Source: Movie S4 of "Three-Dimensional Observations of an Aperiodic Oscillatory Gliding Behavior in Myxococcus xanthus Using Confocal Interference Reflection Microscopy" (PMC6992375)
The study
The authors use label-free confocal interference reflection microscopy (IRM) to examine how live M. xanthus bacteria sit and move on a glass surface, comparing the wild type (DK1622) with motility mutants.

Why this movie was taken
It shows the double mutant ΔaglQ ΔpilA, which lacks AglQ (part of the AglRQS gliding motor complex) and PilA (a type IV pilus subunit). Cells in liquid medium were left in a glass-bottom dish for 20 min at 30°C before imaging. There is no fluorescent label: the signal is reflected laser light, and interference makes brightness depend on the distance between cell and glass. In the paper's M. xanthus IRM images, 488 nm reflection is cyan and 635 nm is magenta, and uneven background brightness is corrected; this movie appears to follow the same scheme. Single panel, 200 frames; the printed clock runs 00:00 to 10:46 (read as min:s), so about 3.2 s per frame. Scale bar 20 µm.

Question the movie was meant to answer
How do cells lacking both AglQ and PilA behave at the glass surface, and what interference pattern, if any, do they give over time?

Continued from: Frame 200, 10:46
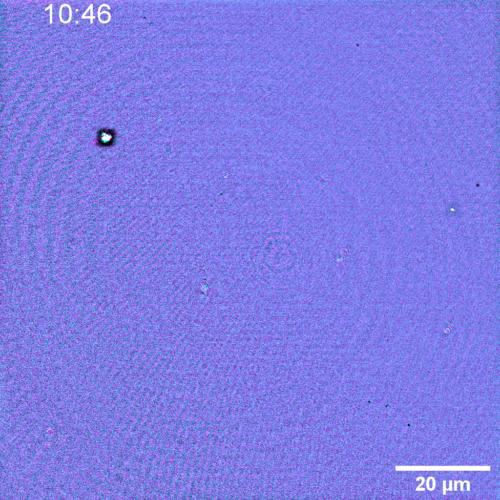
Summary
*Myxococcus xanthus* normally holds and crosses surfaces with AglRQS-driven gliding complexes and retracting type IV pili. These ΔaglQ ΔpilA cells lack both engines, and over 10:46 few came close enough to the glass to reflect. The cell beside the dark speck, below mid-field, probably stayed held near one end throughout. Its basal reflection became solid and brighter from about 01:37, perhaps as that end settled, and kept its place while the free body dipped (05:40, 07:02), tipped up (05:47–05:50, most of 07:15–08:23), and swung sideways and back (10:07–10:26). A left-edge cell turned through about a right angle by 01:24 and rocked until about 04:55; its later fate is unclear. A fresh hold probably formed toward the right side at 08:45 and lasted to 10:46, with another right of mid-field from 09:21. Other cells hovered for seconds to about a minute, some fairly level (near the upper middle, 04:22–05:11; left of the speck's cell, 05:57–06:32), then left. A cell at the upper right edge from 05:34 is distinct from one seen lower on that side at 01:05–01:57. Thermal motion or weak flow explains these irregular swings. No cell travelled directionally.

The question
Cells lacking AglQ and PilA mostly stay off the glass. The few that hold on do so by what is probably one end, wobble without progress, and never show a sustained, continuous flat-contact signal. Their pattern is unstable: compact spots, short streaks or stacked bands that change within seconds as tilt and height vary. Frames 00:06, 04:06, 05:40–05:50, 06:03 and 10:46 show this. The movie answers clearly that no visible cell moves directionally or stays flat, but only partly how cells are attached, because signals are faint, few cells are visible and poles are not marked. The companion movies add the comparison: strongly reflecting patterns cover about 3% of the field in the wild type and 4% in ΔaglQ, where many rods lie flat, but about 0.2%, much of it fixed specks, in ΔpilA and in this double mutant. Loss of PilA therefore probably accounts for the missing flat adhesion, provided similar numbers of cells were loaded.

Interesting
1. The speck's cell keeps its foothold for over ten minutes without PilA pili. An adhesin, residual polysaccharide or Glt protein at one end could hold it, or the speck could be sticky material. I am fairly sure of the persistence, unsure of the cause. Polar markers, clean or coated glass, and adhesin or polysaccharide mutants would test this.

2. The free body repeatedly dips near the glass yet rises again, and level cells hover without sticking. Mutants without pili make no exopolysaccharide (PMC5544727), and exopolysaccharide-deficient cells adhere less and stand upright more often (PMC4731782), though those cells stand on pili. Lost exopolysaccharide is thus a likely cause. I am moderately sure. Adding exopolysaccharide, or restoring it in a pilA strain through pilB suppressors, would test it; killed cells under controlled flow would separate thermal from active motion.

3. Holds seem to range from about a minute (upper right, 09:05–10:00) to the whole recording, suggesting contacts of different strength. Shorter stays need no tether, because a free rod may wander only a few micrometres in half a minute. I am unsure, because tipped cells vanish and few were seen. A membrane dye and many-cell dwell-time measurements would distinguish release from tilting.

